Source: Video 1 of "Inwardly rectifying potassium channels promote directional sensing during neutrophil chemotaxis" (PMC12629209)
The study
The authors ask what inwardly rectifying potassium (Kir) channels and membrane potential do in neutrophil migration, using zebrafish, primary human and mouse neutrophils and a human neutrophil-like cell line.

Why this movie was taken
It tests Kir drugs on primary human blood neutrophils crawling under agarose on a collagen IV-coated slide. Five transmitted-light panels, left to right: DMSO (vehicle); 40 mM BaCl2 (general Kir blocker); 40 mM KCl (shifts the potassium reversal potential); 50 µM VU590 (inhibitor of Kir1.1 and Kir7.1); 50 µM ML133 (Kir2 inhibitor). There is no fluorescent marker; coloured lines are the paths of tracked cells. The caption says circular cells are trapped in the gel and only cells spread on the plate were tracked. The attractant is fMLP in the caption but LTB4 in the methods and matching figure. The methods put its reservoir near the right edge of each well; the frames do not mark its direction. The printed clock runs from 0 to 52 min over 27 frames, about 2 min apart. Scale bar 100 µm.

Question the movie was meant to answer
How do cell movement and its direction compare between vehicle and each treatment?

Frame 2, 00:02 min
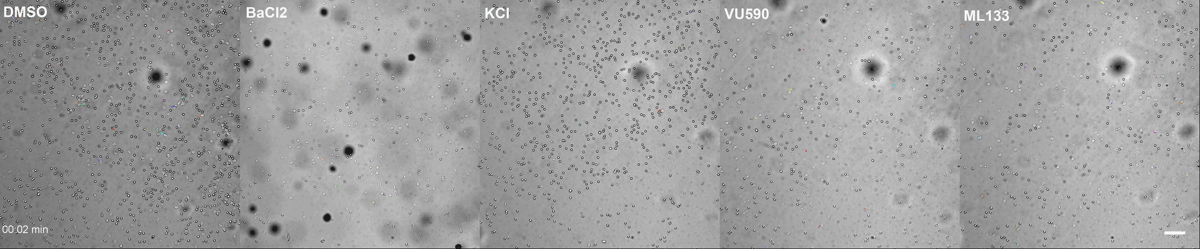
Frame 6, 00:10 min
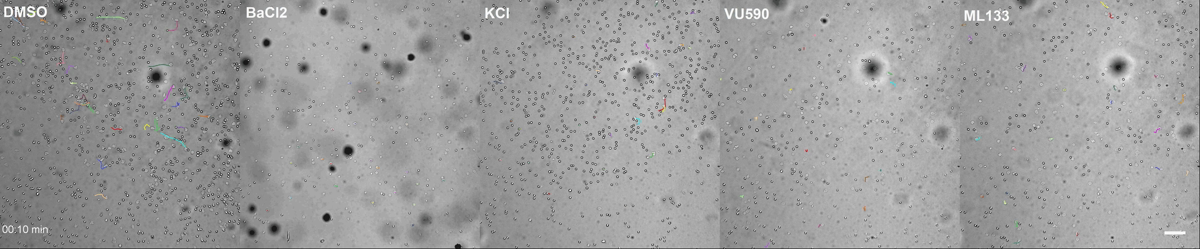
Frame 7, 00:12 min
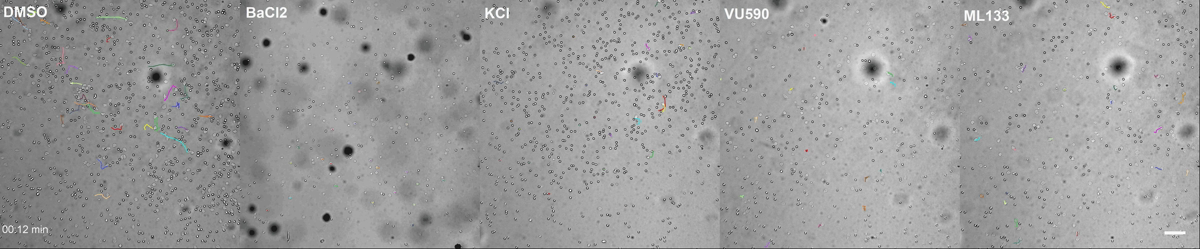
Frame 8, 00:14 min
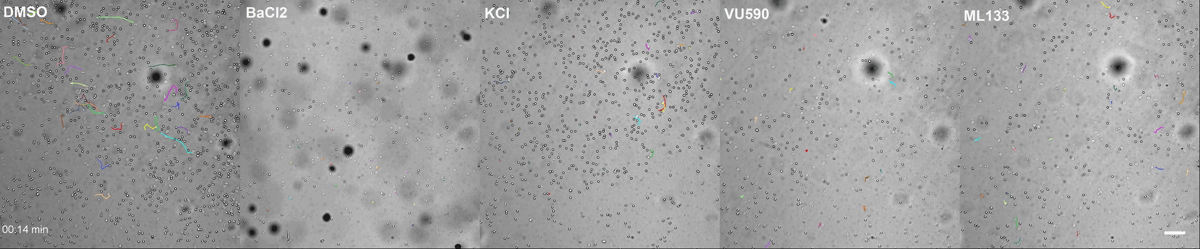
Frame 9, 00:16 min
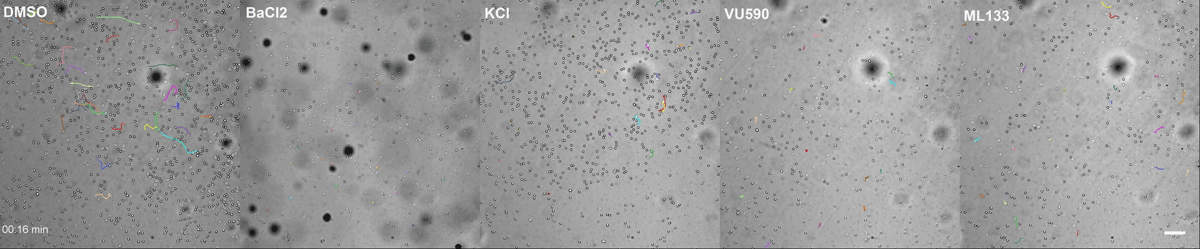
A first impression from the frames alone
Vehicle neutrophils lose shared direction before they lose motility. Seen: up to about 16 min most clear steps go toward the stated reservoir side. By 22-28 min paths curl and loop with about as many steps away as toward, and only later does path growth fade to near stillness. Known: a flattening gradient, receptor desensitisation or high attractant can remove directional bias while fronts still form. Inference: steering and the motility engine fail in sequence. An endpoint measure over 52 min would average a chemotactic phase with a random phase and could hide or dilute a Kir effect on direction.

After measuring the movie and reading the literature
Control neutrophils lose shared direction before they stop
In one untreated well, 28 tracked human neutrophils crawled mostly toward the stated attractant side for about 16 minutes, then moved with almost no common direction at about two-thirds of their earlier path speed, and only later nearly stopped.

The cause of this behaviour cannot be tested from the movie: there is one vehicle well, hand-picked cells, no imaged gradient, and no independent tracking that worked. What follows is about 28 tracked cells.

Neutrophils following an attractant need an engine and a compass. The first reader said the compass fails first. I rebuilt the 28 DMSO paths from the overlays; their whole-movie averages are close to the published plots. For 16 min the cells run right, toward the stated reservoir side, with FMI about 0.6. It falls to 0.25 at 16-22 min and 0.06 at 22-28 min, when steps split 23 right, 24 left. Between 0-16 and 16-28 min bias drops to 0.25 of its value but path speed only to 0.68, a difference that survives bootstrap, looser filtering and removal of uncertain tracks. Slowing alone would leave FMI near 0.52, not 0.15. Path speed falls near 2 µm/min only after 36 min. Enlarged loops show real cells.

The picture is not clean. Only 14 of 28 cells individually keep half their speed while losing over half their bias; 7 of 28 still head right at 16-28 min. Net speed nearly halves, straightness falls as well, and turning points range from 4 to 46 min. One automatic run shows a late bias of 0.29 at 26-36 min. So direction goes before movement as an average, with overlap, not as two sharp failures in sequence.

Diffusion alone would make LTB4 rise through the film, reaching about 13 nM at 2 mm by 16 min (assumed constants). I lean to receptor saturation or desensitisation over the reader's flattening gradient, at about 40%. Drying gels, admitted in the review history, could explain the late stop and could have disturbed the gradient.

The reader's practical warning partly holds. The paper plots only whole-track values, which blend the phases. This dilutes a drug difference and does not create one: in the first 16 min DMSO scores about 0.6, VU590 and ML133 about 0.22, KCl about 0, from short, rough tracks.

Dendritic cells under agar also become less directional as their imaged gradient decays (PMC8033042), and neutrophil recruitment plateaus (PMC5507070); yet LTB4 guides neutrophils in mazes scored over 3 h (PMC5789854). This is a new instance of a known kind. The deciding test is a dye-imaged gradient, attractant renewed at 20 min, and a uniform-LTB4 well.

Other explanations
1. Gradient lost or disturbed (evaporation, drying-driven flow, uptake, the cells' own LTB4), about 30%. For: drying admitted, cue never imaged. Against: simple diffusion predicts rising, not flattening, concentration.
2. Gel stiffening or cell contact deflects cells, about 12%. For: speed and persistence fall in parallel and some track tips lie beside other cells. Against: nothing measured; I did not score contacts.
3. Cells stop steering once concentration stops rising, about 8%. For: reported for neutrophils (PMC5507070). Against: concentration should still rise.
4. Manual choice of cells that ran right at the start, followed by regression to the mean, about 6%. For: tracks are manual (MTrackJ) and were not re-picked blind. My attempts with untracked cells found too few movers (6 early, 5 rightward). Against: bias stays at 0.60 through the second 8 min.
5. Speed and bias falling as one with noise, about 4%. Against: a check simulation, a check ratio difference.

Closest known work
PMC8033042 (opened), nearest: dendritic cells under agar become gradually less directional over up to 6 h as a dye-imaged gradient decays, with straightness and speed over time. Same: time-resolved loss of direction in this assay family. Different: cell, attractant, hours rather than minutes.
PMC5507070 (opened): human neutrophil recruitment to fMLP plateaus at about 90 min, tied to the concentration ceasing to change. Different: counts arrivals, does not separate direction from speed.
PMC3084714 (opened): model with random orientation near the source from receptor saturation and desensitisation. Different: model only.
PMC9038224 (opened): review of GRK2 desensitisation of the LTB4 receptor stopping mouse swarms. Different: arrest, not wandering.
PMC9395945 (opened): dendritic cells steer in stable gradients; cites the opposing rising-concentration claim.
PMC5789854 (opened): LTB4 guides neutrophils directionally in mazes scored over 3 h, which speaks against a general 20-min limit.
What is left as new: the roughly 20-min time course in one primary human neutrophil well, and that a 60-min average mixes the phases.

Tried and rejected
Image correlation of moving cells: failed its positive control, not used.
Tracking untracked spread cells: too few movers; independence from manual selection remains untested.
First head-finder: paths stuck, replaced.
Late rightward bias in drug wells: 11/0 right in a crude epoch analysis, 9/7 in the path check, rejected.
Earlier loss on the reservoir side: left-right FMI difference 0.23 at 8-16 min (permutation p = 0.085) and 0.21 at 16-22 min (p = 0.28), not supported.
Abrupt synchronous switch: not supported.
My earlier statement that isolated cells also lose bias was dropped because isolation was never measured.

